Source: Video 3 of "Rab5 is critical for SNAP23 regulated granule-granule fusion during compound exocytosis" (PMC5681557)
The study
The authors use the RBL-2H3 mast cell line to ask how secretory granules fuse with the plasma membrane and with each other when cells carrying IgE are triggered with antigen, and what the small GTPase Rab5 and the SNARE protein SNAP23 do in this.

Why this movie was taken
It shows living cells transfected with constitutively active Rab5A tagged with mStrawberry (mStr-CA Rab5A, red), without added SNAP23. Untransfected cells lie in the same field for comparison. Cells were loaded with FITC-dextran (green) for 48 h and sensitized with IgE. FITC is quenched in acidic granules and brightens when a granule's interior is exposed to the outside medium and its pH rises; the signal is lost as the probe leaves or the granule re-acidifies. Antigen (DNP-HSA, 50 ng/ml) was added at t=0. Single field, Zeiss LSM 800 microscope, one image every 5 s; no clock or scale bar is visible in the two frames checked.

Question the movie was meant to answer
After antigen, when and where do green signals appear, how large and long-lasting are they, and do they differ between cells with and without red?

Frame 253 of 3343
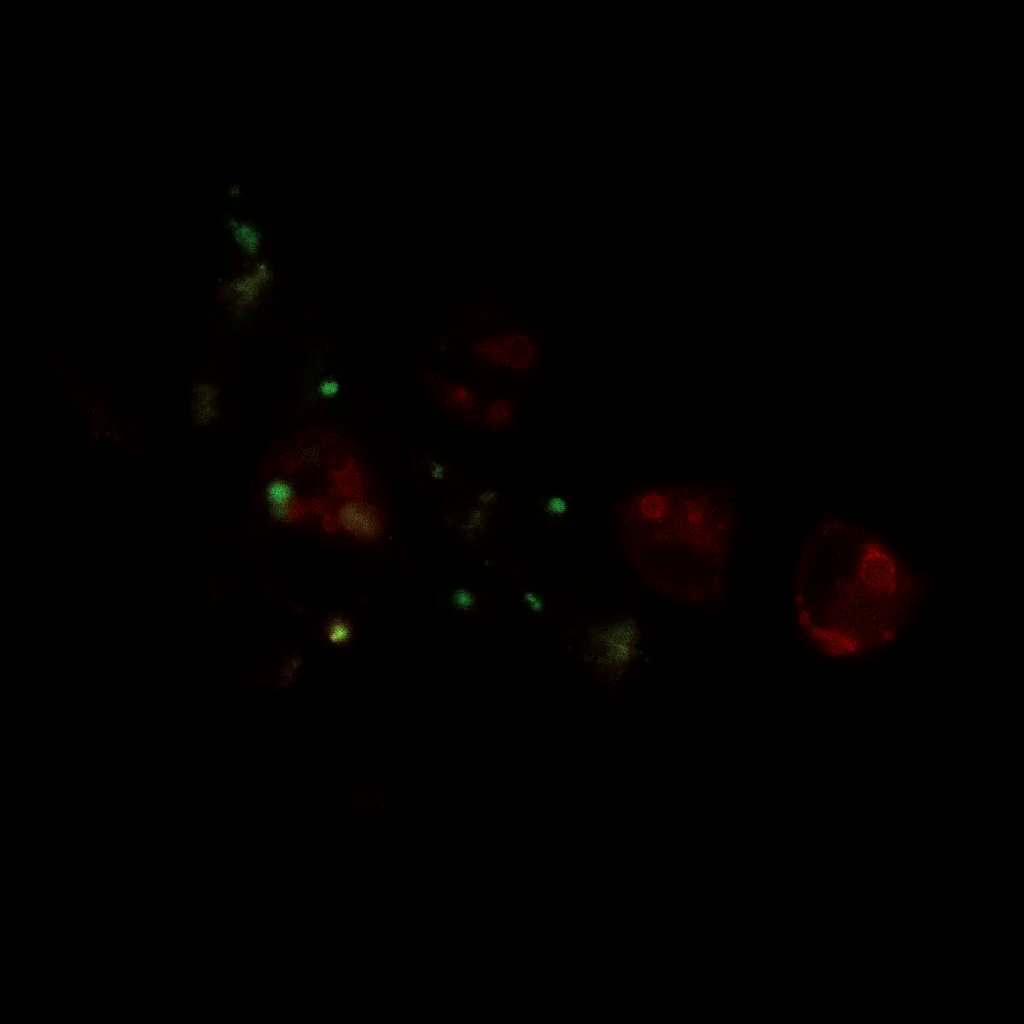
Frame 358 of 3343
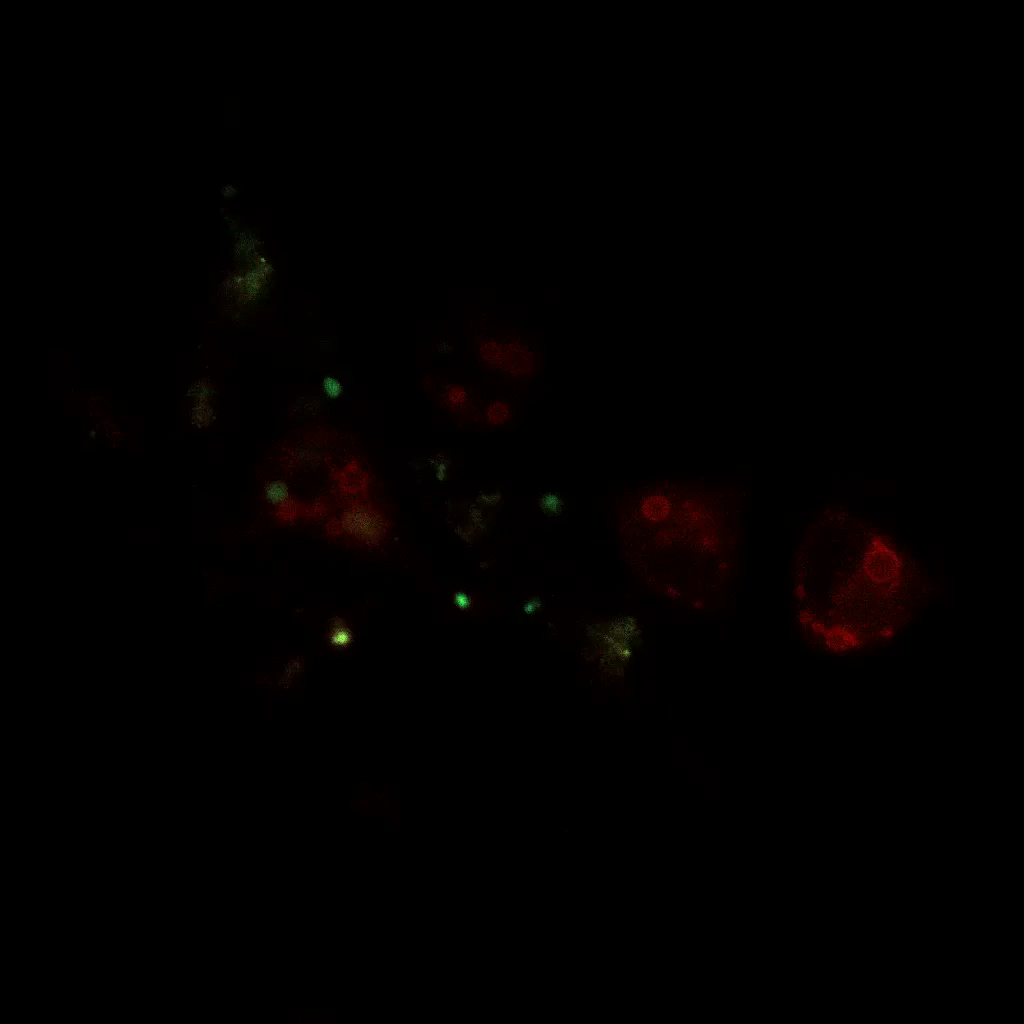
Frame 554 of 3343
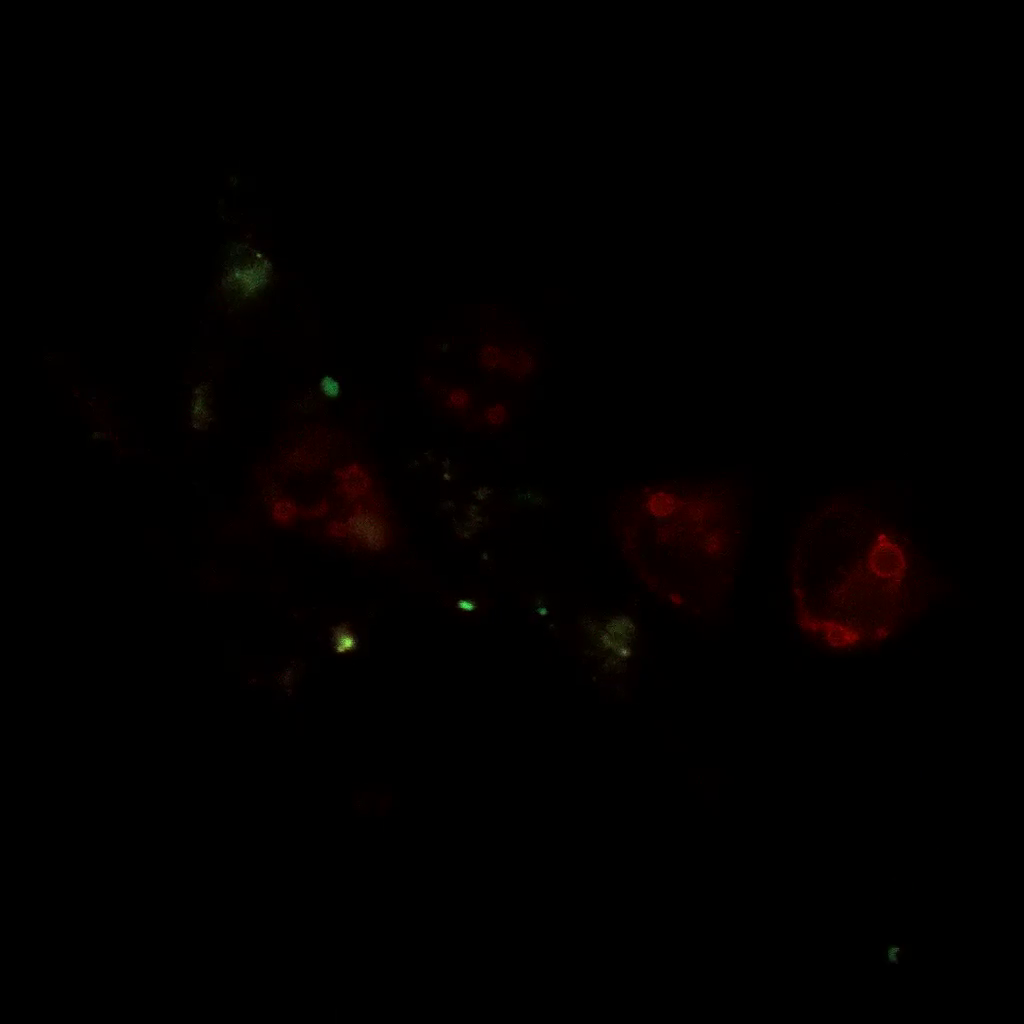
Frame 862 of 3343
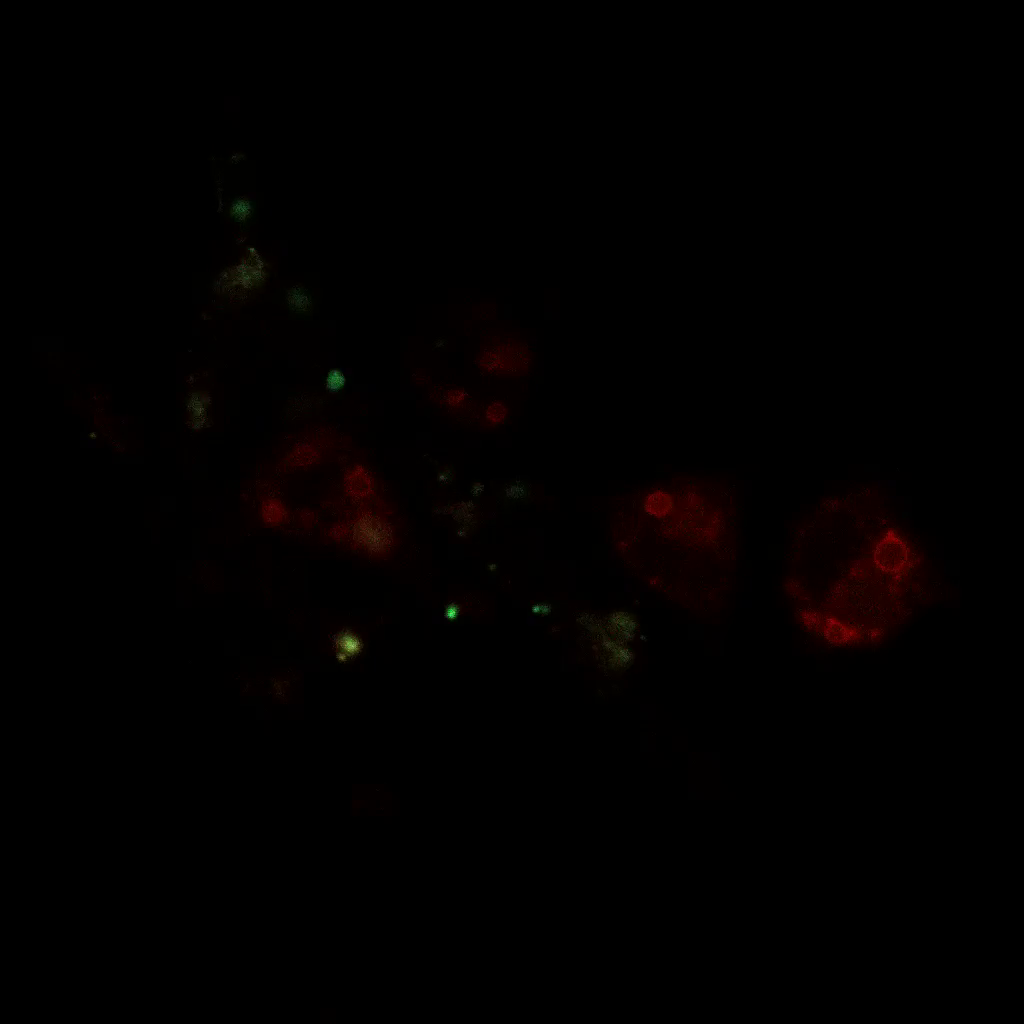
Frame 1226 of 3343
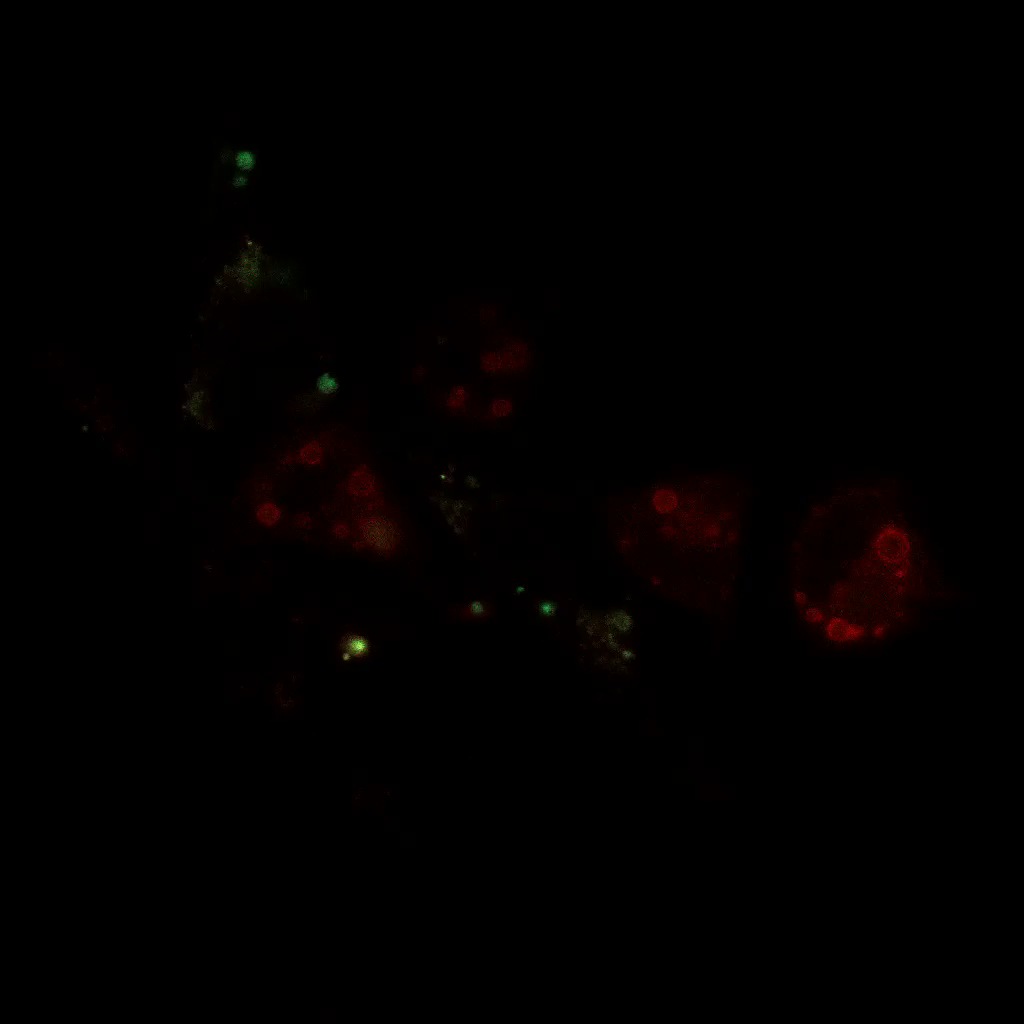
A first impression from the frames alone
A Rab5A ring gathers where a compartment had flashed and gone dark. Seen: in the notes, a deeper round compartment flashes near frame 223 and is almost gone by frame 241. From about frame 500 a diffuse Rab5A patch appears there; it is a ring by frames 859-1145 and stays FITC-dark to the end. Known: Rab5 marks early endosomes and newly internalised membrane. Inference: Rab5A may be recruited to a resealed granule or to membrane retrieved after release, so a ring could report a past opening instead of readiness to release. The alternative is another vesicle arriving as the cell changes shape.

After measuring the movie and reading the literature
A Rab5 ring grows where a granule flashed
In one triggered mast cell, a ring of active Rab5 slowly grew where a compartment without a visible Rab5 ring had flashed as it opened and kept a faint dye residue, but this was 1 of 7 flash sites examined, and the second movie matches only partly.

Can Rab5, argued here to help mast cell granules fuse, also arrive after a granule has opened? First, what speaks against it. Among seven flash sites examined in two Rab5A cells, only one later gained a ring at its own position. No test in these files can show that flash and ring share a membrane: there is one plane, no granule marker and no outside dye.

That one event is real. A compartment in the upper part of the cell brightened about thirtyfold at frame 223 and lost most of the signal by 241. Red was flat there before. The first reader missed a weak FITC residue that stayed until about frame 500. Red began to rise around frames 403-475, while residue remained, and the two centres agreed within 1-2 px. The patch then doubled and became rim-like by about frame 1021, without FITC, to the end. At frame 2101 it was the only ring in the four Rab5 cells with no earlier ring score above 6 within 25 px.

Focus is the strongest rival. Autofocus was used, and a ring in a cell that never flashed blurs and returns, with a shift near the onset of the patch. When that reference ring was equally sharp, the site scored 6 before the flash and 25 at frame 1261; a ring in the same cell gained no contrast. This lowers the rival but does not exclude a local change in cell height. Also, about a third of low-scoring positions in this cell, and in a cell without a detected flash, gained ring signal, partly because rings drift.

Video 4 is only a partial match. A FITC-dark ring grew between two earlier flash sites from about frame 1041, and focus-matched frames differ. But red patches were there before the flashes, the ring is about 11 px from the last residue, and other rings appeared where no flash was found. I do not count it as a repeat.

So the sequence is seen; cause, resealing and recruitment are untested. The paper shows Rab5 around granules during fusion (Fig. 6h) and does not follow a site after its FITC is gone. Chromaffin granule membrane is known to reach early endosomes after release. What is left as new is one tracked mast cell site, in a cell overexpressing a constitutively active mutant. Volume imaging with a granule membrane marker and outside dye would decide it.

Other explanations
1. A ring already present above or below the plane came into focus through autofocus or a change of cell shape (about 35%). FOR: cell 2's large ring blurs at frames 541-1147 and returns with no flash; the red onset overlaps that shift and the loss of two FITC residues; autofocus was used; site contrast correlates with cell 2's rings (rho 0.51). AGAINST: matched-focus frames differ, but local cell height is not excluded. 2. Another vesicle, or coalescing Rab5 endosomes, filled the space (about 20%). FOR: a faint red patch lay 12 px away before the flash; space between nucleus and edge is narrow; in Video 4 rings appeared at places with no flash found at them, for example near (463,688) and (353,371). AGAINST: shared centre with the residue. 3. Rab5 was on the granule all along but too dim (about 5%). FOR: the paper shows Rab5 on fusing granules, Fig. 6h. AGAINST: flat profile, then a more than twofold rise. 4. Codec or bleed-through: rejected for the late ring, which has green of about 1-2, and for the residue, which outlasts several 30-frame compression cycles.

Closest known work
PMC5681557 (source, opened) is nearest: same cells, CA Rab5A around granules during fusion. Left as new: one tracked site where a Rab5 ring appears minutes after, not during, the flash. PMC3788349 (opened, passages): chromaffin granule markers soon co-localise with EEA1 after release; same general idea that released granule membrane enters early endosomes, but in pieces and without live Rab5 on a shape-keeping granule. PMC12141310 (opened, passages): CA Rab5 enlarges granules, Rab5 promotes granule-endosome fusion; no timed Rab5 ring after opening in the passages read. Abstract only: PMC2726762 (Rab21 and Rab5 on macropinosomes) and PMC9388853 (VAMP3 in RBL-2H3 exo- and endocytosis). No direct match in eight searches of the open library; Azouz 2014 and Bonifacino 1989 were not read.

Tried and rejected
REJECTED: that flashes generally leave rings. Main movie: 1 of 3 sites (upper-left 15.4 to 0.4, lower lobe 13.3 to 4.8 by frame 2101; the lower lobe lay by a ring visible at frame 97). Video 4 upper cell: 0 of 4 at their own positions (A 13.5 to at most 12.7; B 7.2 to at most 6.5; C 9.0 to at most 13.2; D 1.7 to at most 7.1). REJECTED: Video 4 as a clean repeat. Its ring at (439,480-490) lies about 11 px from the last residue, between sites A and B, and the pre-flash score within 25 px was already 13.5 from red patches there, against 20.1 later. In its favour, frames 641-741 had a sharp reference ring (19-22) and a low site score (4-5), and frame 1141 had reference 20.1 and site 12.5. REJECTED: that rings occur only after openings; cells 2-4 carry rings with no detected flash. LIMITS: flash sites in Video 4's lower cell were not counted; the automatic event list was cut off and mostly re-detected drifting granules. The random-position test counts ring drift as gain, so rings were also matched within 25 px. Compression cycles every 30 file frames. Two calls failed (3, 16).

